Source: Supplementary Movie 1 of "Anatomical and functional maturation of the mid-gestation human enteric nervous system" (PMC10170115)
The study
The authors examine second-trimester human fetal intestine (13–23 postconceptional weeks, PCW), describing how the enteric nervous system is organised and recording how isolated pieces of living intestine move in an organ bath.

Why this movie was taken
It is part of the description of small-intestine motility at different gestational ages, here the youngest jejunum example shown. A 30 mm segment of 14 PCW jejunum from a non-diseased fetus lies in circulating, carbogenated Krebs solution at 37 °C, pinned at its mesenteric border. The caption mentions no drug. Single view, monochrome camera from above, no fluorescent marker; the intestine is the pale horizontal tube on a dark background. Proximal is left, distal is right. The movie covers 10 min, recorded at 3.75 frames/s and played at 20x speed; no clock or scale bar is printed. Changes in the width of the tube reflect changes in intestinal diameter.

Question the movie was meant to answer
Does the diameter of the 14 PCW jejunum change over time, and if so where do changes begin, do they travel along the tube, in which direction, and how regularly?

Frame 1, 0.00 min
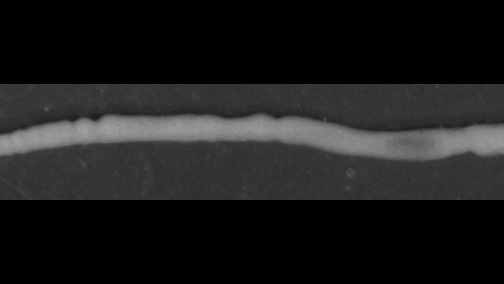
A 14 PCW human jejunum is a small tube with an epithelium-lined lumen, wrapped by an inner circular and an outer longitudinal layer of smooth muscle. Neural crest-derived enteric neurons and glia lie between and beneath these layers. In mature intestine, interstitial cells of Cajal pace the muscle with electrical slow waves. Calcium entry makes the circular muscle shorten and narrow the lumen, while enteric circuits excite or relax it so that contractions mix or propel the contents. In embryonic mouse and chick gut, propagating contractions appear before neurons are needed to drive them, so any activity here could be myogenic, paced or neural. Without drugs, diameter alone cannot separate these. The recording can test whether the isolated segment generates its own rhythm, where it starts and which way it travels.

At the start, the jejunum is open along its length, with no deep ring of contraction closing it. Short notches indent one border in the proximal part and near the middle, and another indents the opposite border near the distal end. These may be local muscle contractions, or fixed folds and tethering at the mesentery; one frame cannot decide. The darker patch in the distal third is probably luminal content or a thinner, distended wall.

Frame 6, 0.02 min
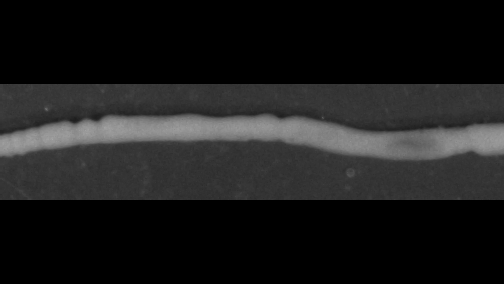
The jejunum is already mechanically active: over about a second, its wall changes shape locally while the lumen stays open. Near the middle, the broad shallow narrowing spreads along the tube, its main dip shifting proximally while a weak second dip appears distal to it. The next narrowing, further distally, moves slightly distally. The proximal notches creep only a little, and the distal-end narrowing and dark patch hardly move, so the whole tube is not simply sliding. In the most proximal part, the border gains a faint new indentation and the wall a weak crease across it, consistent with a band of circular muscle beginning to shorten.

The middle notches now look less like fixed folds or tethering and more like shallow contractions. Their movement in opposite directions could mean that excitation is passing both ways between coupled muscle cells, recruiting the next band as the previous one relaxes; longitudinal muscle pulling the wall is a weaker alternative. One short step cannot establish a rhythm, or show whether muscle, pacemaker cells or neurons are the source.

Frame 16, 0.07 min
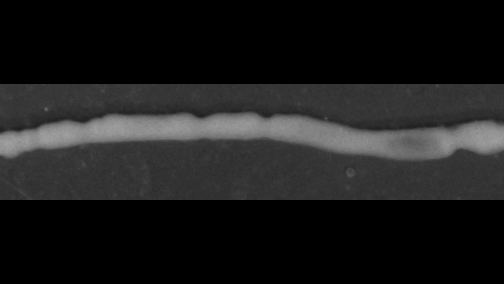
The circular muscle is now producing distinct contractions that travel in both directions. Near the middle, one broad shallow narrowing resolves into two that move apart, one proximally and one distally, while the wall between them widens again. This is what a local initiation site would produce: excitation spreads outward through coupled muscle, and the muscle behind it relaxes. An older, more distal notch fades as the new distal-going one approaches.

The distal-end narrowing deepens into a partial ring indenting both borders and moves slightly proximally toward the dark patch, which stays put. Of the two proximal notches, the leading one fades as it creeps distally, and the one behind it keeps moving distally toward the same stretch. They are therefore not fixed folds but probably successive waves that run the same way and stop in the same region. Further proximally, another narrowing deepens and edges proximally.

Several start sites and two-way travel fit myogenic conduction better than polarised, neurally directed peristalsis, but do not exclude neural or pacemaker input. About three seconds cannot show a rhythm.

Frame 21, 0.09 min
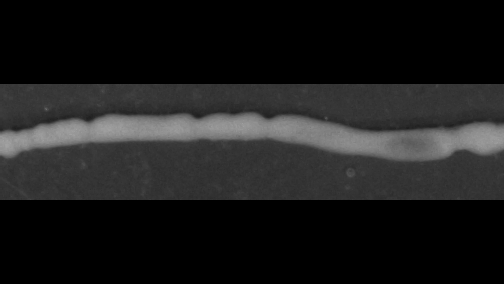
A second initiation site may now be active in the proximal jejunum. There, a shallow narrowing of the circular muscle that was already edging proximally continues that way, while a faint new narrowing appears just distal to it within about a second and the wall between them bulges. The new one could be a patch of muscle starting to fire in the wake of the earlier wave, rather than one contraction splitting in two. The middle pair continues to separate. Opposite-going waves fit excitation starting in a small patch and passing both ways through coupled muscle, probably with a brief refractory period that keeps each wave from turning back.

The next narrowing along, the surviving proximal notch, moves distally and a faint crease now crosses the wall there. It is now heading toward the middle pair's proximal-going wave. In embryonic chick gut, colliding waves annihilate (PMC5319669), so their meeting would be a good test.

The distal partial ring barely advances, and the dark patch stays in place, so no propulsion is evident. The pacemaker's identity and rhythm remain open.

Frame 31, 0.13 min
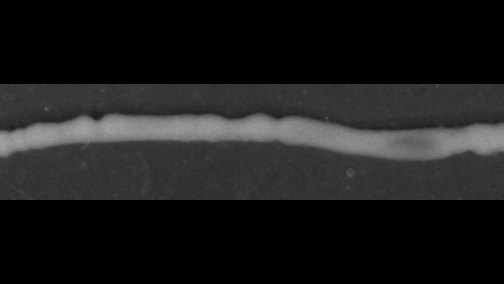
The middle initiation site appears to have fired again. The circular muscle between the two separating waves, which had just relaxed, narrows into a new contraction that deepens within about a second and is now broad and shallower, much as the earlier one looked before it split. Renewed firing a few seconds later suggests that this patch recovers quickly and probably acts as a temporary pacemaker, but two events do not make a rhythm.

Its earlier waves end differently. The distal-going one keeps advancing, while the proximal-going one stalls and fades well short of the proximal notch. The collision test therefore never happened, and this wave died without visible contact, perhaps because it entered poorly coupled or still refractory muscle. The proximal notch persists, creeping distally and slowing.

The distal partial ring relaxes, with its proximal side opening first, so its remnant lies further distally; its earlier proximal advance was not sustained. The dark patch stays put, so these contractions still look non-propulsive.

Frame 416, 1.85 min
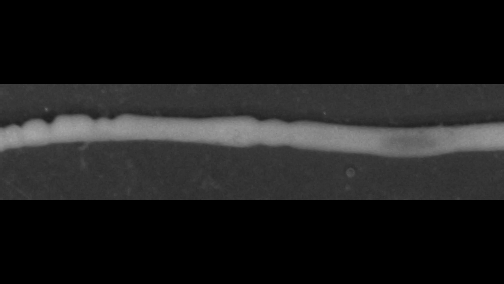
Over nearly two minutes, the middle jejunum has proved to be a regular pacemaker. Its circular muscle first fires about every 9 s, each time sending shallow contractions both ways. At about 1.2 min the proximal-going partner fails, while the distal-going waves continue without missing a beat. At 1.85 min a shallow narrowing still travels distally and fades, and a new one forms at its starting place about 8.6 s after the last. The site lies slightly distal to the earlier one, so either the leading patch has shifted or the wall proximal to it can no longer contract or conduct. The rhythm outlasts the loss of one arm, which suggests that pacing and spread are separable.

The proximal jejunum remains busier, with indentations travelling distally while weaker ones creep proximally. Its distal-going waves now return about every 8 s, faster than the middle, so the two regions run on separate clocks that are close in rate.

The distal end, which also contracted about every 9 s at first, has been quiet since about 1 min. The dark patch remains in place, so distal-going waves here still produce no visible transport.

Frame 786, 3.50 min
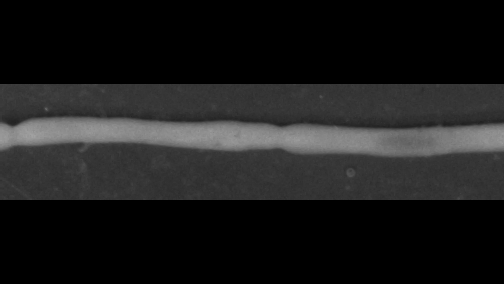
The middle jejunum keeps the same steady rhythm, while the proximal jejunum has become simpler. In the middle, circular muscle narrows over a broad stretch, relaxes from the proximal side, and gathers into a notch further distally. This has recurred about every 8.6 s since 1.85 min, varying by only a few tenths of a second. A local pacemaker firing seven times a minute is therefore well supported. The wave goes only a short distance and has at most a very short proximal-going arm, so its reach probably depends on local coupling or refractoriness.

The proximal jejunum has lost most of its crowded indentations; a long stretch fell smooth between about 2.5 and 3.2 min. At the most proximal end, one contraction deepens over several seconds into a ring drawing in both borders and creeps slowly distally. Such waves there do not return with every middle beat, so separate clocks, or failure to follow each beat, remain likely. Fewer start sites may now be active.

The distal end stays quiet and the dark patch nearly in place, so there is still no visible propulsion.

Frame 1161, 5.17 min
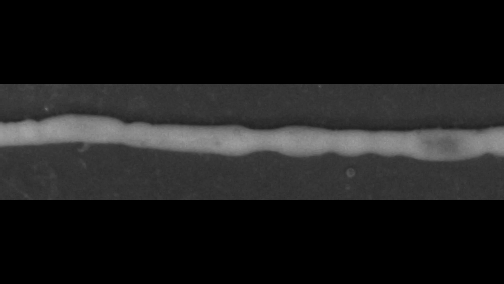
The jejunum has recruited more muscle: from about 4.0 min the distal half, quiet at 3.50 min, begins to contract beside the dark patch. It soon carries a regular train of shallow waves that start there about every 9 s and run proximally, several following one another. The middle ring still re-forms about every 8.6 s, but it now starts at the centre of its stretch and spreads both ways before fading. It has regained a proximal-going arm without losing the distal one. Neighbouring trains running in different directions suit local sites in coupled muscle better than fixed polarised circuits, though neural input remains possible.

The proximal jejunum hosts brief sites. A deep ring fired repeatedly distal to the smooth stretch from about 3.5 min; later another, nearer the proximal bulge, re-forms nearly in place for a few beats in step with the middle, although one shared spell could be chance.

The dark patch shifts distally by about a tenth of the visible length between 4.0 and 4.5 min, just as the muscle under its old position starts contracting, and briefly darkens there again between beats. A tag on the wall beside it stays put. Recruited muscle has therefore probably squeezed contents a short way distally, although the waves themselves run proximally; local wall thickening could add to the effect.

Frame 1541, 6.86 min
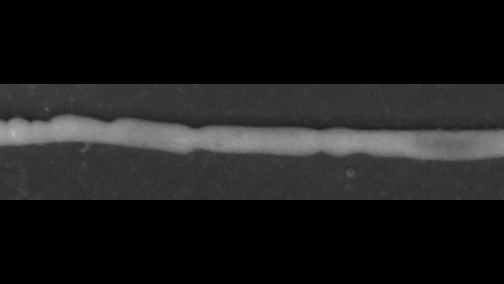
The jejunum's leading sites have been rearranged again. The middle pacemaker, which had fired about every 8.7 s since the start, faded and stopped at about 6.5 min after some 45 beats. From about 5.9 min a new site further proximally began firing at nearly the same interval, so the two overlapped before one was left. The new ring deepens within a couple of seconds and drifts slightly proximally; it had skipped the previous beat. In the distal half, the train of proximal-going waves continues, and two contractions now creep proximally together. Its start site has retreated from the dark patch, leaving the muscle beside it relaxed.

Near the proximal bulge, crowded notches relax, then two contractions move apart as the wall between them widens. The distal-going one heads toward the new ring. Opposing waves at the same moment fit several competing start sites in coupled muscle. A refractory-muscle model of chick gut likewise lets favoured sites drift or disappear without nerves (PMC9465477).

The dark patch lengthened distally once a constriction beyond it relaxed, at about 6 min. Its proximal edge has not returned to its starting place, so contents displaced earlier seem to have stayed displaced.

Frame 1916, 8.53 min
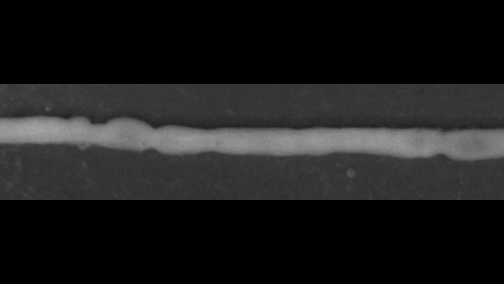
The jejunum keeps two regular trains going while a new site opens in the circular muscle beside the dark patch, relaxed at 6.86 min. In the distal half, waves still set out about every 8.7 s and run proximally; the two nearest the patch creep proximally and fade as others follow. Within about two seconds a new ring forms inside the patch, well behind them, so it probably has its own start site.

The ring splits the patch, leaving a faint remnant at its proximal edge and a compact portion distally. Contracting muscle probably thickens the wall and pushes contents aside, much as at 4.0–4.5 min. Whether the contents stay displaced cannot be told from one beat.

The site that took over at 6.86 min has widened into a ring that fires about every 9 s and sends short waves both ways. Eight seconds after its last contraction it is only beginning to narrow again, so it is late, not silent. Just proximal to it, another ring relaxes and returns at nearly the same place. In the proximal jejunum, two close notches merge into one deep ring that then weakens as another forms distal to it. Neighbouring patches have similar intervals but small differences in timing.

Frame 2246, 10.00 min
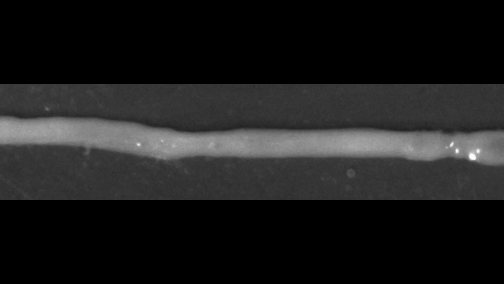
The jejunum ends quieter at both its proximal end and in its distal half, but two sites still beat. From about 8.6 min, contractions in the proximal jejunum crept proximally over tens of seconds; after about 9.75 min its circular muscle is smooth, and the deep ring, bulge and notches of 8.53 min stay absent. The train of waves in the distal half fails at about 9.7 min. The middle-proximal site, however, keeps firing about every 9 s: it draws two narrowings into the wall within about two seconds, the more proximal one broadens slightly proximally, and both largely relax about four seconds later, leaving a shallow waist. Near the distal edge, the site that opened in the dark patch continues, sending contractions distally. The tissue has thus lost some trains, not its pacing. Fatigue, refractoriness or inhibitory input could explain the losses. The new white glints are surface glare, not muscle or calcium signals, and a change in the fluid surface could also have flattened the wall.

The dark patch now shows only at the distal edge, having moved on as the distal site became active; local squeezing is likely, directed transport unproven. Over ten minutes, contractions begin at shifting sites and travel short distances in both directions, but each site keeps a regular beat. This favours paced or myogenic activity, though neural input remains untested.

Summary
This 14 PCW jejunum excites itself: bands of circular muscle shorten, narrow the tube by about a fifth, and relax within seconds. Each active site beats regularly for minutes and then stops while another takes over. A mid-segment site fired some 45 times, about every 8.7 s, from the start to about 6.5 min. It sent waves both ways until about 1.2 min, then mainly distally, and both ways again by 5.17 min. A distal-half train began at about 4.0 min and ran proximally until about 9.7 min. A further site, just proximal to the middle, started at about 5.9 min and was still firing at the end. The proximal jejunum was the most changeable and fell smooth at about 9.75 min.

The kymograph samples only the extreme proximal border. Its irregular activity, with only small ripples after about 7 min, therefore under-represents the steady rhythm elsewhere. Its gradual border drift reflects movement of the segment as well as diameter.

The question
Answered for diameter, site, direction and regularity. Diameter changes throughout. Contractions begin at several sites and travel at roughly 1% of the visible length per second (about 0.3 mm/s if the view spans the 30 mm segment). They go distally, proximally or both ways, and none covers more than about a fifth of the view. No wave crosses the whole segment. Rhythm is local but sustained: successive beats at the middle site usually differ by only a few tenths of a second, at about seven per minute, and most other regular sites run at 8–9.3 s. There is no whole-segment coordination. The movie cannot identify the pacemaker.

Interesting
First, separate sites share nearly the same interval. Some keep an almost constant lag for a minute or two and then drift, as weakly coupled oscillators would. This is faster than early chick jejunum, at about one per minute (PMC5319669). Chick waves become more regular when interstitial cells of Cajal become active (PMC9465477), and in human small bowel such cells first differentiate around the myenteric ganglia (PMC5783873). A pacemaker-cell origin is plausible, with moderate confidence; ANO1 inhibition would test it.

Second, the mid-segment waves lost and later regained their proximal arm while the beat continued. Local refractoriness or coupling may set direction, rather than polarised nerves. In the companion 14 PCW duodenum movies, similar trains recur at about 8 s in tetrodotoxin and 7–7.5 s before it, so nerve action potentials are not required there. That is another segment, and both recordings have long quiet spells.

Third, the dark patch shifts distally twice, at 4.0–4.5 min and after about 8.5 min, each time as the muscle beneath it starts to contract; a nearby wall tag stays put during the first shift. Recruitment of a contracting region probably squeezes contents aside even when its waves run proximally. Confidence is moderate; luminal beads tracked against wall markers would decide.

